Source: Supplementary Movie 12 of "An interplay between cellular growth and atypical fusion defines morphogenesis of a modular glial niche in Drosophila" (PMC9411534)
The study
Cortex glia (CG) are large, net-like glial cells that wrap neural stem cells and their progeny in the fly larval brain. The authors ask how individual CG cells build this network and how neighbouring CG units relate to each other where they meet.

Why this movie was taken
It is one of three live movies of the contact region between two differently coloured CG clones. The CoinFLP method randomly makes CG express cytosolic GFP or cytosolic mCherry (called RFP in the figure legend). No gene is knocked down. The brain was dissected from a larva about 34 h after hatching, kept alive in culture medium and imaged by confocal microscopy on the ventral side of the ventral nerve cord. Left panel: merge (GFP green, mCherry magenta); middle: GFP alone; right: mCherry alone. The printed clock runs from 0 to 153 min, about 3 min per frame. No scale bar is visible in the frames supplied.

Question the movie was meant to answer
What does the cytoplasm of two neighbouring CG clones do at their border over time?

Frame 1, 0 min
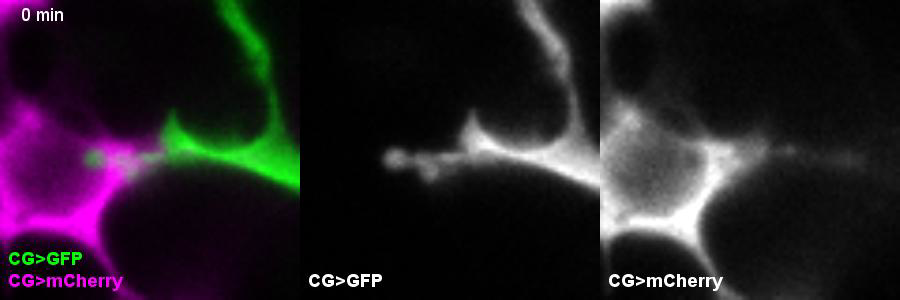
Cortex glia build the honeycomb that houses neural stem cells in the larval nerve cord: each glial cell stretches thin sheets of cytoplasm around many stem cells and their progeny, and neighbouring glia must together leave no gaps. The unlabelled, rounded dark spaces here are probably stem cells or their young lineages, with glial cytoplasm squeezed between them. CoinFLP has marked one glial clone with cytosolic GFP and its neighbour with cytosolic mCherry. Because both proteins are soluble, they report where each cytoplasm reaches and could also spread from one clone to the other if their membranes opened to each other. The movie therefore tests whether this border is a fixed boundary, a zone of exploratory protrusions, or a site of cytoplasmic exchange.

At the start, the two clones already interlock. The GFP clone sends a thin, beaded process with a bulbous tip into mCherry territory, while the mCherry clone extends a much fainter strand along the GFP-filled arm. The main bodies remain largely distinct, so there is no sign yet of wholesale mixing. The overlap could be interdigitated or stacked processes; a small opening cannot be excluded from one frame. The rounded, moderately mCherry-positive region beside the GFP tip may be a glial nucleus or a cell thinly covered by glia.

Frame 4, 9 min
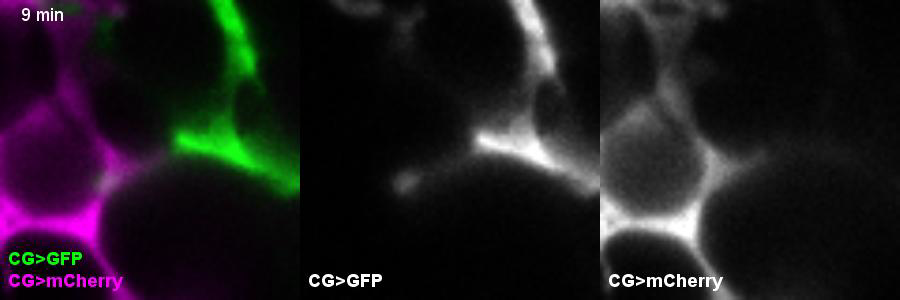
The cortex glial border changes within minutes, while the two main cytoplasms stay separate. The GFP process pulls its tip back by 3 min, when the surrounding glia change little, so this step is probably true retraction. Its beads then merge into a thicker, club-like end by 6 min.

By 9 min only a faint neck links a dim bulb, still lodged at the mCherry clone's edge, to the bright GFP arm. This later fading is probably mostly focal. Between 3 and 9 min the rounded mCherry region dims by more than half and gains a sharper rim, the GFP side branch brightens, and a small unlabelled gap, perhaps a cell, opens at the GFP branch point. Actin-driven withdrawal and draining of cytoplasm could contribute, but cannot be separated from the change of plane.

The mCherry strand along the GFP arm is clearest at 3 min and nearly lost by 9 min, with the same uncertainty. Neither main body visibly gains the other's protein, which argues against a wide, lasting opening. The rounded region could still be a glial nucleus or an enwrapped cell.

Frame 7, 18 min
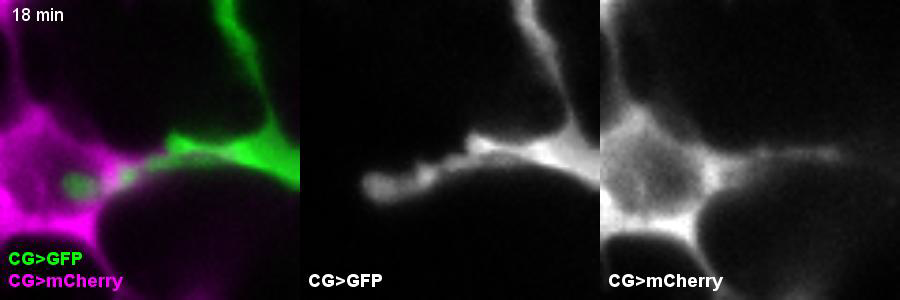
The GFP glial cell again shows a long process inside its neighbour. Its bulb fades almost completely by 12 min, then returns at 15 min as a bright, round swelling at the mCherry clone's edge, with a dim patch just beyond it. The surrounding glia change little in this step, so cytoplasm has probably flowed into the bulb or the bulb has moved into the optical plane. By 18 min a continuous beaded process links arm and tip, and its tip overlaps the rounded mCherry region where the dim patch lay. The process had therefore probably kept its reach while partly out of plane, and the faded neck was not a lasting retraction.

The 15–18 min step includes a focal shift: the gap at the GFP branch point vanishes and the mCherry strand reappears along the GFP arm. Still, both clones clearly hold processes along each other.

The GFP bulb stays compact instead of spreading. Freely soluble GFP should disperse within seconds through a wide opening, so the bulb is probably still membrane-bound, lying over, under or pressed into the neighbour.

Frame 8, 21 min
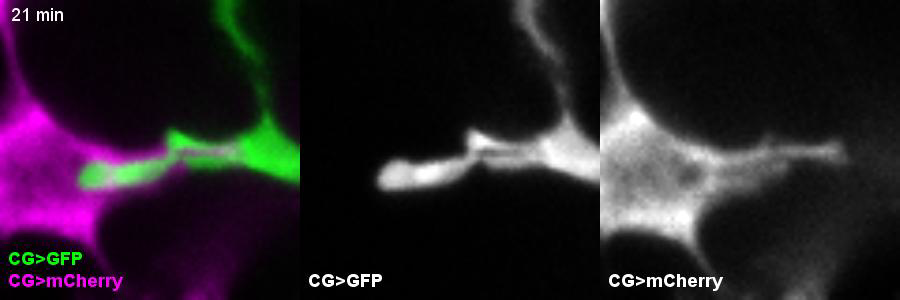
The two cortex glia now interlock like fingers. The GFP process has become a thick, bright club linked to its arm by a narrow neck, with its tip drawn back slightly, while the mCherry strand reaches along the GFP arm more strongly than before and ends in a small swelling.

The dark slit splitting the GFP arm lies where the mCherry strand runs, and a dim spot in mCherry cytoplasm roughly matches the GFP tip. Each process therefore seems to displace the other's cytoplasm, as expected if it is pushed into a membrane-lined groove or pocket. Along the club's shaft, however, the two signals still overlap, so stacked sheets or limited local exchange remain possible.

The club's filling probably reflects cytoplasm entering the process, but the GFP side branch dims and the rounded mCherry region loses its sharp rim, so a focal shift probably contributes. Neither main body gains the other's protein, which supports my earlier view of a membrane-bound bulb.

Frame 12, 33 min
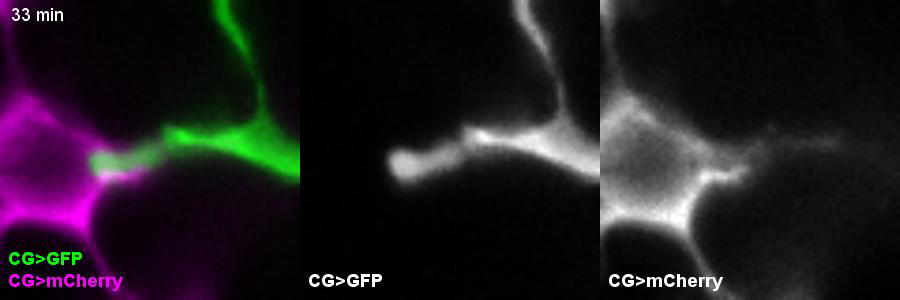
The GFP glial process pushes deeper into its neighbour, then appears shorter. From 21 to 27 min it lengthens into a chain of swellings. The last step, 24–27 min, is probably true extension, since the optical plane is by then shifting back the other way. By 30 min its tip is bent and notched, and by 33 min a shorter, dimmer club remains. Extension at this speed suggests exploratory protrusion, perhaps driven by actin remodelling.

The mCherry strand reaches the opposite way, and at 27 min its swollen end fits a small gap in the GFP arm. Gaps in mCherry cytoplasm likewise match the GFP swellings at 24–27 min. This reciprocal exclusion strengthens the view that each clone's membrane is pressed into a pocket of the other. Some overlap persists, so stacked processes or a small opening remain possible, but neither main body visibly gains the other's protein.

The shortening is less secure. From 27 to 33 min the deeper mCherry haze fades by half, the strand dims, the GFP slit closes and the rounded mCherry region regains a broad, dim interior. A focal shift therefore explains some or much of the apparent retraction.

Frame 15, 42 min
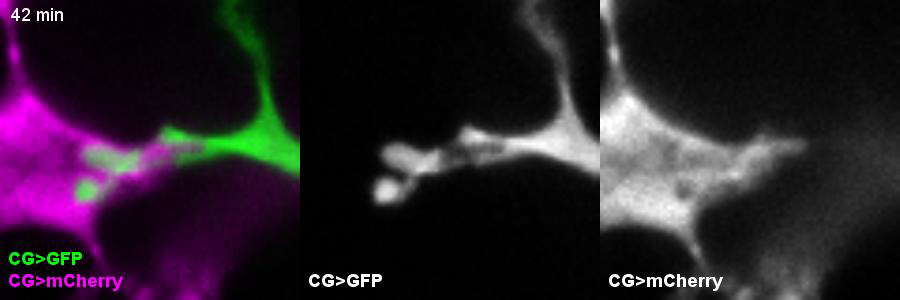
The GFP glial process now grips its neighbour with two fingers instead of one. At 36 min its club thins to a stalk with a small bead, and a dim second swelling appears deeper along the mCherry clone's edge. By 39 min the process is clearly forked, and both bulbs persist at 42 min. Actin-driven branching could do this, but the rounded mCherry region fills in and the GFP side branch dims from 39 min, so a focal shift may have revealed an existing branch. The shortening at 33 min may therefore have been partly a change of plane.

The mCherry cell meanwhile shows a broad wedge along the GFP arm, whose shaft becomes lacy, with gaps where mCherry runs. A dark spot in mCherry cytoplasm matches the lower GFP bulb. Several fingers from each clone thus seem to interlock, each probably membrane-bound. The upper bulb still overlaps mCherry, probably by stacking, though local exchange remains possible; neither main body visibly gains the other's protein.

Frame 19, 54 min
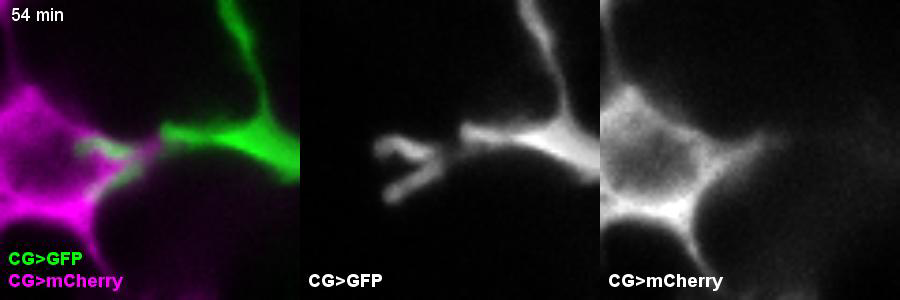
The GFP glial cell makes its deepest foray yet into its neighbour, then withdraws. Most of the advance comes by 45 min, when the lower finger becomes a long, slender process. At 48 min its swollen tip lies well inside mCherry territory, and by 54 min it is back near its 42 min reach. Actin-driven extension and retraction could work this fast.

As the finger advances, mCherry cytoplasm shows a dark groove along it at 45 min and a dark patch at its tip at 48 min. This supports a membrane-bound finger indenting its neighbour; neither main body visibly gains the other's protein.

The upper branch shrinks, reappears as a bulb at 51 min and forms a hooked finger by 54 min, with only a dim link joining the fork to its arm. Meanwhile the rounded mCherry region regains a dark interior and bright rim, and deeper mCherry haze fades, so a focal shift probably contributes to the apparent withdrawal and detachment. Both fingers now flank that region, perhaps a glial nucleus or an enwrapped cell.

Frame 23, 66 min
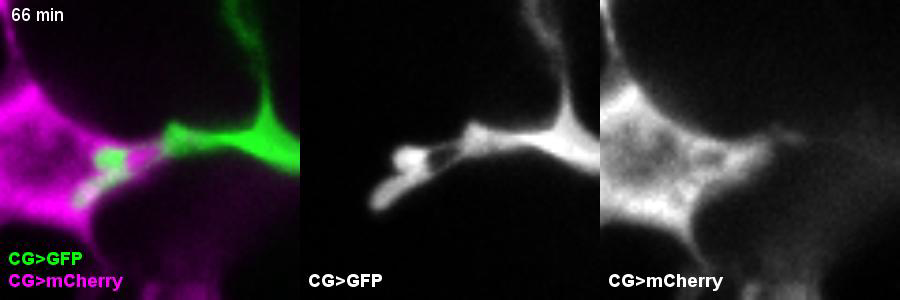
The GFP glial cell keeps reworking its two fingers inside the neighbour. The lower finger creeps farther along the mCherry clone's edge from 57 to 63 min, then shortens by 66 min into a thick, bright club. The upper hook dims at 57 min to a faint trace beyond a bulb, shows again at 60 min as a dim finger ending in a bead, and is a rounded knob by 66 min. Repeated extension and withdrawal would fit actin-driven probing, but the dimming at 57 min is probably focal, as the GFP side branch brightens and the deeper mCherry haze fades.

By 66 min two thin GFP strands join the fork to its arm, so the near-detachment at 54 min was probably mostly a change of plane. The strands ring a GFP-free gap filled by mCherry cytoplasm, while a dark hole in mCherry matches the upper GFP knob. Each cell thus seems to hold a piece of the other, probably in membrane-lined pockets. The lower finger still overlaps mCherry, so stacking or slight exchange remains possible, but neither main body visibly gains the other's protein.

The thin mCherry strand also reappears along the GFP arm. The GFP side branch dims and deeper mCherry haze returns, so a focal shift contributes to the late brightening.

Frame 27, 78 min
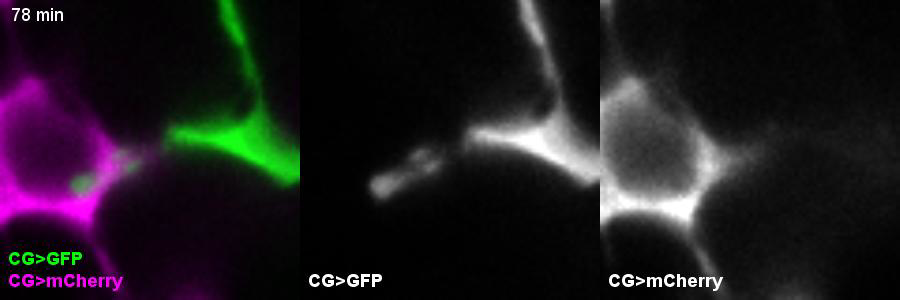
The GFP glial cell shows a very deep thrust into its neighbour that is gone almost as fast. By 69 min the lower finger ends in a long, sausage-like swelling far inside mCherry territory, joined to the fork by only a fine neck. By 72 min its tip is back near the mCherry clone's edge, beside a rounded upper knob, and finger and knob are still there at 75 min. Cytoplasm may have been pushed into a narrow protrusion and drawn back, perhaps by actin. However, the deeper mCherry haze is strongest at 69 min, so a branch briefly entering the plane could look similar.

At 69 min mCherry is clearly depleted where the GFP swelling lies, and at 72 min a weaker dark patch fits the GFP tip. Each favours a membrane-lined pocket; neither main body visibly gains the other's protein.

By 78 min the fork has dimmed and looks cut off from its arm. The mCherry wedge fades too, while the GFP side branch sharpens, so a focal shift probably explains much of this. The rounded mCherry region now shows a smooth, even interior, dimmer than its rim but well above the unlabelled spaces, making a glial nucleus the likelier identity.

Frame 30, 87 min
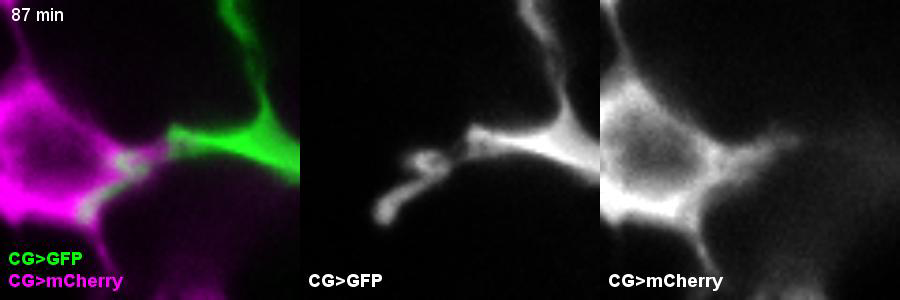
The GFP glial cell shows its fork as rounded beads, then as a continuous finger again. At 81 min the upper branch is a bright, smooth sphere with only a dim tail along the lower finger. By 84 min two swellings lie in a row, and by 87 min a slender process runs along the mCherry clone's edge, with a small curl at its base and faint strands back to the arm.

Cytoplasm may be shifting between swellings as actin or membrane tension narrows the necks. A pinched-off fragment could look the same at 81 min, but the renewed continuity makes a thin or out-of-plane neck likelier. In either case, such compact GFP argues for an intact membrane.

Much of the recovery is probably focal. As the finger returns, the deeper mCherry haze more than doubles, the GFP side branch dims, the rim around the mCherry nuclear region broadens and the mCherry strand above it, visible at 72 min, comes back. The mCherry wedge reappears in the same step, with its tip meeting the frayed end of the GFP arm, so its growth cannot be taken as real extension. It does show that both cells overlap there. Neither main body visibly gains the other's protein.

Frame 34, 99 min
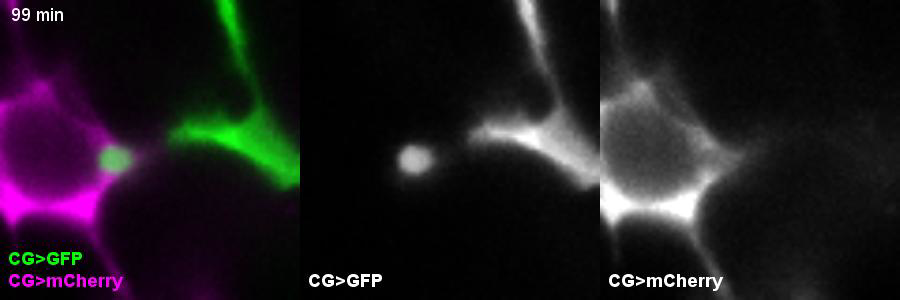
The GFP glial cell draws its lower finger in and rounds up what remains beside the mCherry clone's edge. Between 87 and 93 min the finger shortens and beads while the swelling at its base brightens. By 96 min only a stubby tail remains, and by 99 min a smooth, round bulb sits alone. The early steps are probably true retraction. The optical plane does move, since the mCherry nuclear region brightens and blurs and the deeper haze grows, but it moves toward the level that showed the longest fingers at 24–27, 48 and 69 min, and this time the finger is short. Loss of actin support, with membrane tension rounding up the rest, is a plausible cause.

The final isolation is less certain. From 96 to 99 min the wedge shortens, deeper mCherry haze fades and the GFP side branch sharpens, much as around 78–81 min, when continuity later returned. Some cytoplasm and a thin neck may therefore lie out of plane, but a pinched-off or engulfed fragment remains possible. The sphere overlaps mCherry without spreading, so its GFP is probably still membrane-enclosed.

The mCherry region's even, sharply bounded disc further favours a glial nucleus.

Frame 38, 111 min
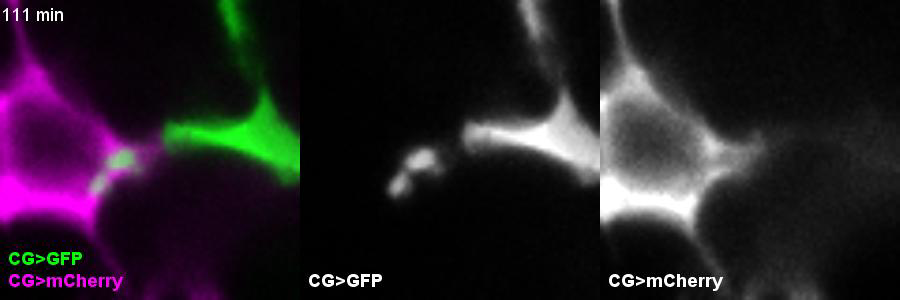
The GFP glial cell's foothold in its neighbour persists and changes from one sphere into a pair of beads. The sphere shrinks and dims at 102 min, with a faint tail deeper along the mCherry clone's edge. It partly recovers by 105 min, and by 108 min a second bead lies where that tail was. Both beads remain at 111 min.

A focal shift probably explains much of this: a rounded gap opens at the GFP branch point at 102–105 min and is gone by 111 min, as the mCherry nuclear disc shrinks within a broader rim and the mCherry wedge again extends toward the blunt GFP arm.

The foothold has nevertheless become smaller. In a comparable plane, the GFP in it at 111 min is about half of what it was at 63 min, while the GFP arm has not faded. Cytoplasm has therefore probably been withdrawn on balance, though some may lie out of plane. No clear GFP link bridges arm and beads throughout, so a severed fragment becomes more plausible, though a fine neck could be missed. The beads stay compact, arguing against their GFP mixing freely into mCherry cytoplasm.

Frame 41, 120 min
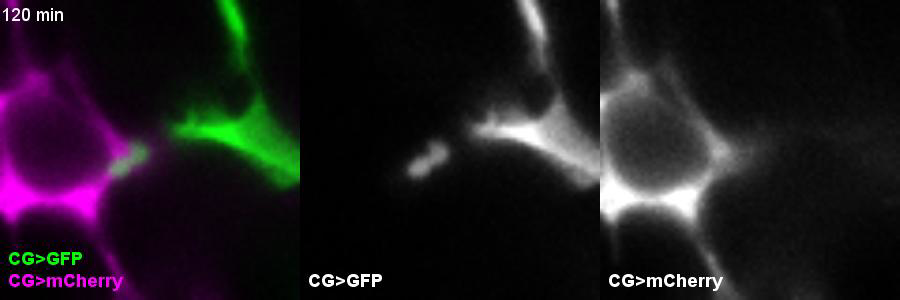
The GFP glial material lodged in the neighbour keeps changing shape, although no GFP link to its arm is visible. The two beads become a cluster of three swellings at 114 min, reaching over the edge of the mCherry nuclear region. They then merge into a bent, branched body by 117 min and appear as a smaller, dimmer pair at 120 min. A passive, sealed fragment would be expected to round up, so this reshaping suggests either actin still working in a finger joined by an unseen neck, or the mCherry cell moving a piece it has engulfed. The GFP still does not spread into mCherry cytoplasm.

The 114–117 min changes are probably real, since the GFP arm and mCherry nuclear region stay nearly constant. The 120 min step is less secure: the nuclear disc sharpens, the mCherry wedge fades and shortens, a gap opens at the GFP branch point, and the arm's blunt end becomes tapered and frayed. A focal shift could explain much of this, including the apparent shrinkage.

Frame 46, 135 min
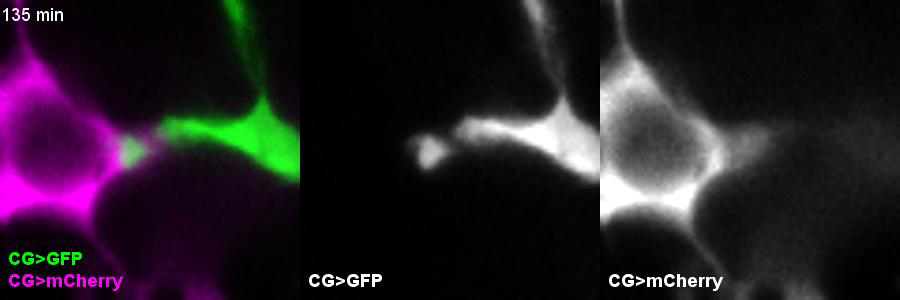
The GFP glial material in the neighbour outlasts another near-disappearance, and the two cells meet closely again. At 123 min it becomes a thin, curved finger just inside the edge of the mCherry nuclear disc, with a faint tail pointing back toward the GFP arm. By 126 min only a dim dot remains; this brightens through 129 and 132 min into an angular, hooked body at 135 min. The finger probably lies over or under the nuclear region, or indents it.

Much of the fading and recovery is probably focal: the gap at the GFP branch point stays open until 129 min and then closes, as the nuclear disc shrinks within a broadening rim. The blunt GFP arm now nearly reaches the hooked body, with mCherry cytoplasm from the regrown wedge between them. The tail weakly favours a hidden neck over a severed fragment, without settling it. Neither main body visibly gains the other's protein.

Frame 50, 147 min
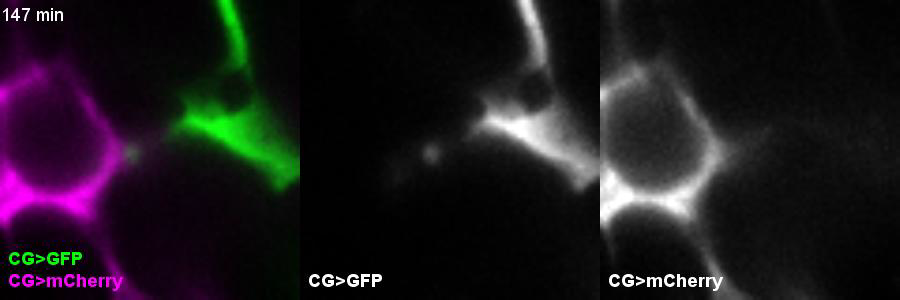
The GFP glial cell makes one more branched probe into its neighbour, and this time a link to the arm shows. By 138 min the hooked body has opened into two lobes, one reaching over the edge of the mCherry nuclear region, and a faint GFP thread runs from the other toward the arm's blunt end. This favours a finger on a very fine neck, so the severed fragment I considered more plausible at 111 min now looks less likely, though a thread near the detection limit is not proof.

By 141 min the deeper lobe has faded to dim wisps beside one round bead, which shrinks to a dim dot by 147 min. The first step may be retraction. The later fading is probably mostly focal: the mCherry wedge fades, the nuclear disc sharpens, and the gap at the GFP branch point reopens as the arm's end frays. Neither main body visibly gains the other's protein, so any cytoplasmic exchange here remains below what this movie can show.

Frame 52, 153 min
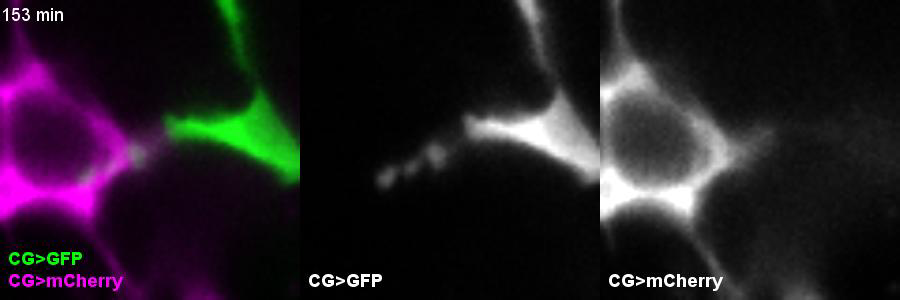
The GFP glial cell has GFP-filled cytoplasm deep in its neighbour again, so the near-loss at 147 min was not its final withdrawal. By 150 min an elongated swelling brightens along the edge of the mCherry nuclear region while the nearer bead stays dim. The gap at the GFP branch point remains open, so cytoplasm may really have moved into an existing finger. By 153 min three beads form a row pointing back toward the arm, as expected of one narrow process with swellings, although no continuous GFP link is clear.

The foothold is now small. In a comparable plane, it holds roughly a quarter of the GFP seen at 39 or 63 min, so the GFP cell has probably withdrawn most of this process, though some may lie out of plane. The last step coincides with a probable focal shift: the gap closes, the nuclear disc shrinks and the mCherry wedge returns toward the blunt GFP arm.

The beads overlap mCherry without a clear matching gap, so stacking or local exchange remains possible. The study reports that CG units can fuse, but over these 153 min neither main body visibly gains the other's protein; the border is dynamic and interlocked, without wholesale mixing.

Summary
Cortex glia share one task: their thin cytoplasmic sheets must enclose neural stem cells and their progeny without gaps, so neighbouring glia must fit closely where they meet. Here the border was busy while the main glial bodies stayed largely in place. At 0 min the GFP clone already held a beaded process in mCherry territory, and a faint mCherry strand ran along the GFP arm. The GFP process was a thick club at 21 min and forked by 39–42 min. It reached deep into the neighbour at 48 and 69 min, showed as a lone sphere at 99 min and two beads by 111 min, and ended as a row of beads at 153 min.

Much of the apparent coming and going is focal. The whole field, both clones included, passes through the optical plane about every 23 min, and the GFP process looks shortest or dimmest near the same turning points (about 12, 36, 57, 81, 102–105, 126 and 147 min). The mCherry wedge and strand rise and fall with this cycle too. A second border from the study drifts with the same period, nearly in step, so an imaging cause is likely. Differences between frames in similar planes are more trustworthy: the process really changes shape, and its GFP falls to about half by 111–117 min and roughly a quarter at 153 min. Actin-driven probing is a plausible cause, but nothing here reports actin.

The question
The movie answers this partly. GFP-filled cytoplasm sits inside mCherry territory throughout, extends (24–27, 42–45 min) and retracts (87–93 min), while mCherry cytoplasm lies along the GFP arm (21–27, 33 min). The clones therefore interlock dynamically. Gaps in mCherry matching GFP swellings (24–27, 45–48, 69–72 min) favour membrane-bound fingers in pockets. Elsewhere the signals overlap, including at 153 min, which could be stacking or local exchange. Neither main body visibly gains the other's protein, so wholesale mixing did not occur here. The authors describe borders ranging from probing or little interaction to active cytoplasmic transfer; this one looks like probing. Without a membrane marker or full depth, small openings or a brief fusion cannot be confirmed or excluded.

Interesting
First, GFP material lodged in the neighbour often shows no link to its arm (99–132 min), yet it keeps changing shape, including at 114–117 min when the plane is fairly steady. It could be a finger on a very fine neck or a fragment being engulfed. The thread at 138 min favours a neck, with low to moderate confidence. Fast z-stacks with a membrane marker, plus photobleaching of the arm or beads, would test continuity.

Second, the GFP cell loses most of this foothold over the second half of the movie. It could be giving up a failed contact, or cytoplasm could have moved out of plane; in-plane loss is moderately secure, its cause a guess. Beading (0, 111, 153 min) might reflect membrane tension where actin support weakens. Depth-corrected volumes, an actin reporter and acute inhibition of actin assembly would test this.

Third, the deepest GFP probes end beside the rounded mCherry region, probably a glial nucleus, and seem to reach farther than the mCherry wedge. This could mean preferred contact sites or unequal invasiveness, but one border gives low confidence. A nuclear marker, many borders and swapped fluorophores would tell.

